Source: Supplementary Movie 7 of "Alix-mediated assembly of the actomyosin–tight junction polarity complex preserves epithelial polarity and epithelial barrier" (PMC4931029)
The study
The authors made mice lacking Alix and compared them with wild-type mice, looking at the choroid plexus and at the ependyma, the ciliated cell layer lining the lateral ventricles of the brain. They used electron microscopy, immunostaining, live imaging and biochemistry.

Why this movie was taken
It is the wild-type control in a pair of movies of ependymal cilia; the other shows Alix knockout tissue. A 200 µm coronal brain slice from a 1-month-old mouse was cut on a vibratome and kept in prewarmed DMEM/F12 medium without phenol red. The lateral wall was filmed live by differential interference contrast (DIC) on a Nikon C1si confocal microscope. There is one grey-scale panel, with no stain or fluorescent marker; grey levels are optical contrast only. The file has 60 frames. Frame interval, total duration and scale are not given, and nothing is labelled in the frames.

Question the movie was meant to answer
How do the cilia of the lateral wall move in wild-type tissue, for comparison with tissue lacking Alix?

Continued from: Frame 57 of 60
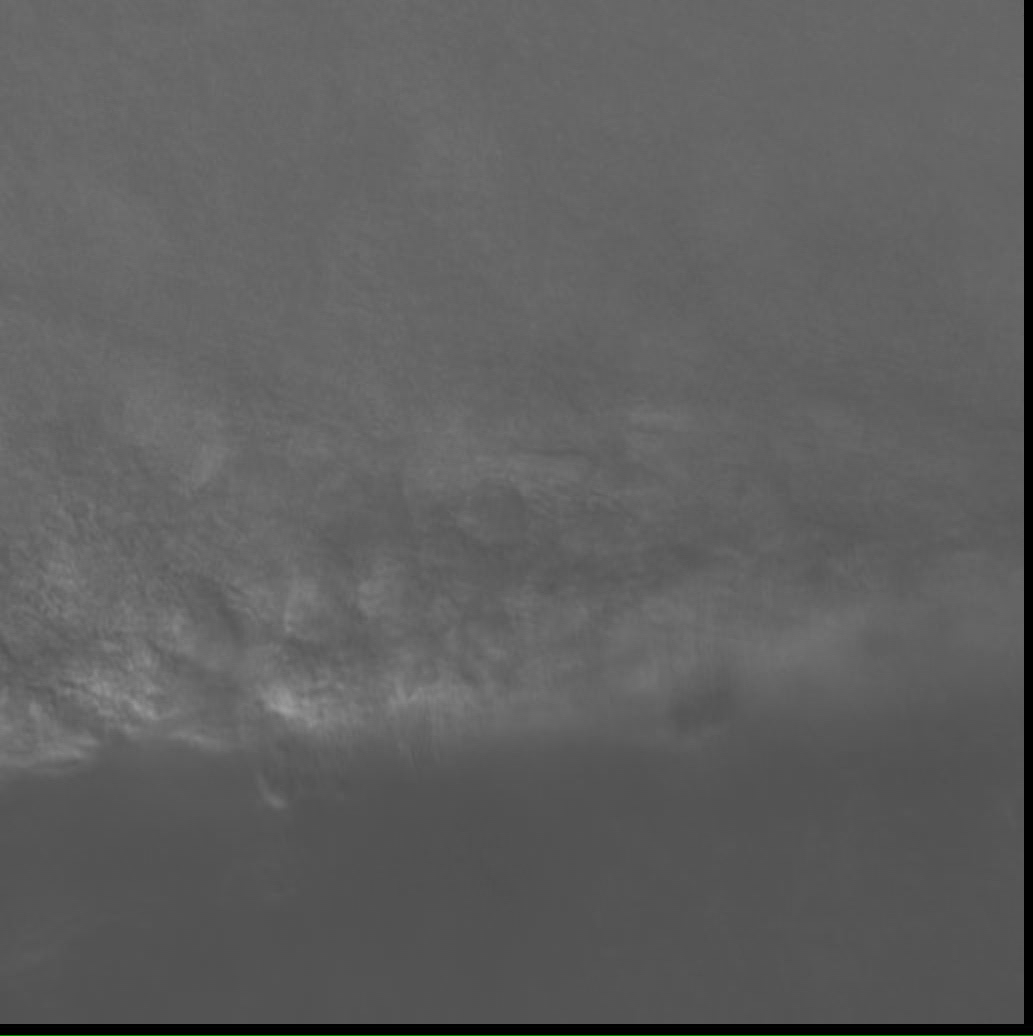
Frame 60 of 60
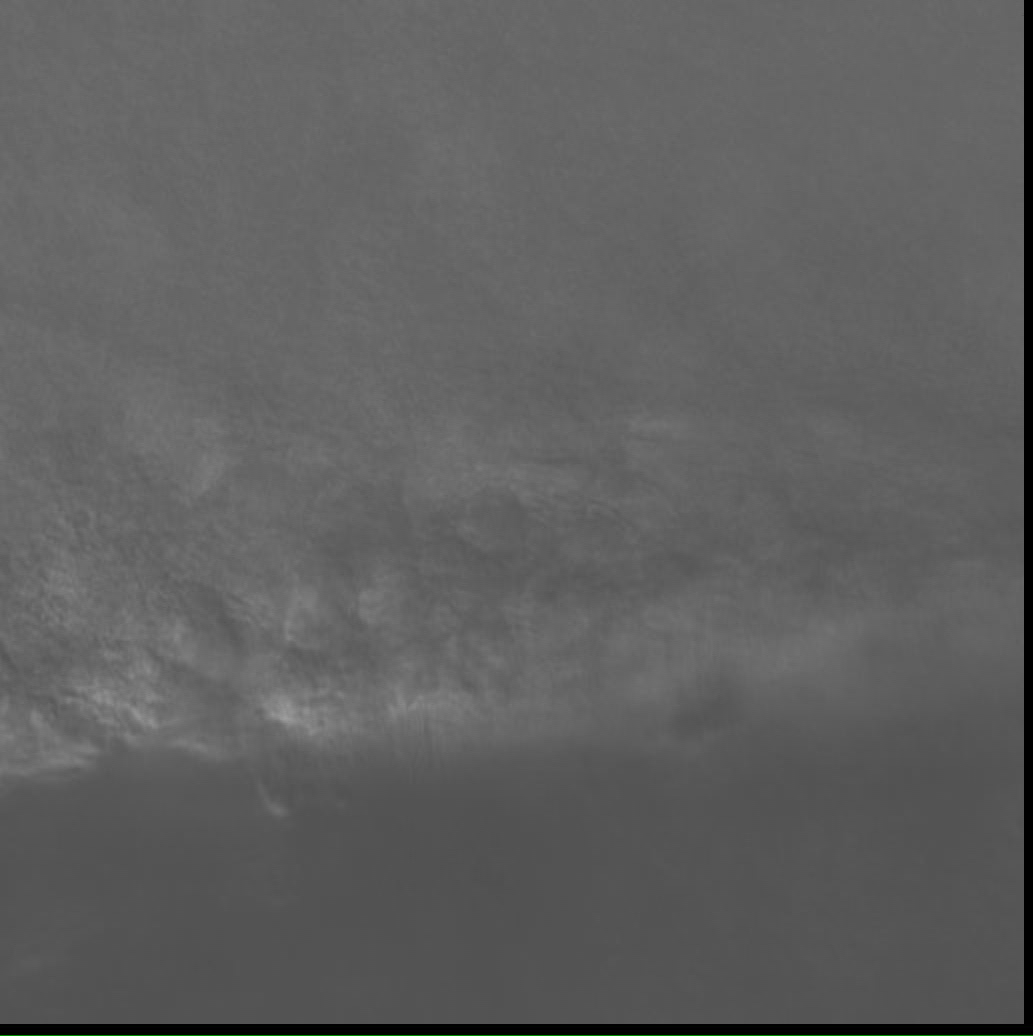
The ependymal cilia show no new behaviour in these last frames. In the most distinct tuft, the soft, slightly slanted shafts give way to more upright lines at frame 58 and to lines with mixed slants by frame 60, all from the same apical stretch. The tuft is faint, but it still changes more than the empty medium does, while the cell bodies keep their pattern. This is probably the same dynein-driven beat caught at other phases; the firm case rests on the sharper strokes seen earlier.

The cell bodies and the nearer debris move together slightly farther toward the lumen, as expected of slice drift, with no sign of cells detaching. The cilia beside the blurred dark body are too indistinct to judge.

The wild-type wall therefore stays in place with its cilia, with one tuft moving throughout and a neighbouring group that beat widely while it was in focus. Whether its cells share a beat direction, or drive net flow, is not shown.

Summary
Ependymal cells line the ventricle as an epithelium whose motile cilia move fluid. Axonemal dynein, powered by ATP, bends each cilium above a basal body anchored in the apical cortex; the movie resolves the shafts but not this machinery. The frame interval is unknown, so times are frame numbers. Two neighbouring groups of cilia beat. In the most distinct tuft, shafts reach into the lumen and bunch, spread, cross and curve from the same apical stretch, with a new shape in nearly every frame from start to end. On the neighbouring stretch, shafts sweep from one lean to the other along the wall, most clearly between frames 10 and 11 and between frames 18 and 19. They become faint after about frame 30, return around frames 39–47 and are then lost. The wall drifts steadily toward the lumen, by about one and a half visible shaft lengths in all. Its outlines lose contrast from the first frames onward, while the debris next to the wall sharpens, so the slice is probably also moving in depth. The fading of both groups is therefore probably a change of optical section, not weaker beating. The epithelium shows no obvious detachment or contraction.

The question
The movie answers the question partly. Wild-type lateral-wall cilia are motile: shafts change lean, spacing and curvature above stable roots while the cells beneath keep their pattern. The neighbouring stretch at frames 9–13 and 18–19 shows the widest strokes, with the two leans differing by roughly 100 degrees; the tuft at frames 1, 17 and 33 shows the changing shapes. Successive tuft shapes show no regular repeat. Wild-type mouse ependymal cilia in other slices beat about 11 times per second [PMC2791093], so the recording probably undersamples the stroke. Sets of parallel arcs, as at frames 13 and 19, could be cilia moving together or one cilium drawn repeatedly by the scan. Beat frequency, power-stroke direction, synchrony between cells and net flow cannot be read. Cilia in the paired Alix knockout movie also change shape between frames, so the comparison turns on how they move together, which these recordings show only qualitatively.

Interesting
Neighbouring groups look as if they beat in different planes: the tuft's shafts stay roughly upright while they spread and close, whereas the adjacent shafts swing widely along the wall. This could mean different basal-body orientation, a different angle of view onto a curved wall, or slicing damage. The difference is clear; its cause is not. High-speed imaging followed by basal-foot staining of the same cells would test it.

Not all cilia move alike. Fine lines beside the debris near the tuft barely change from frame to frame, and those beside the blurred dark body change only about half as much as the tuft's relative to their contrast. They may be still cilia, cilia beating toward and away from the viewer, or out-of-focus ones. Confidence is moderate that they move less and low about why; faster imaging at several depths would separate these.

The blurred dark body drifts about a seventh less than the nearby epithelium, so the gap between them narrows, and its outline becomes smaller and more detailed. It may lie at another depth as the focal plane moves, or be a loose cell or debris held elsewhere or by ciliary flow. I am fairly sure of the lag and unsure of the cause. The rounded bulge on the wall also flattens gradually through the movie. A shrinking bleb is possible, but the same focal change is at least as likely. Drift-corrected stacks with membrane and viability dyes would help with both.

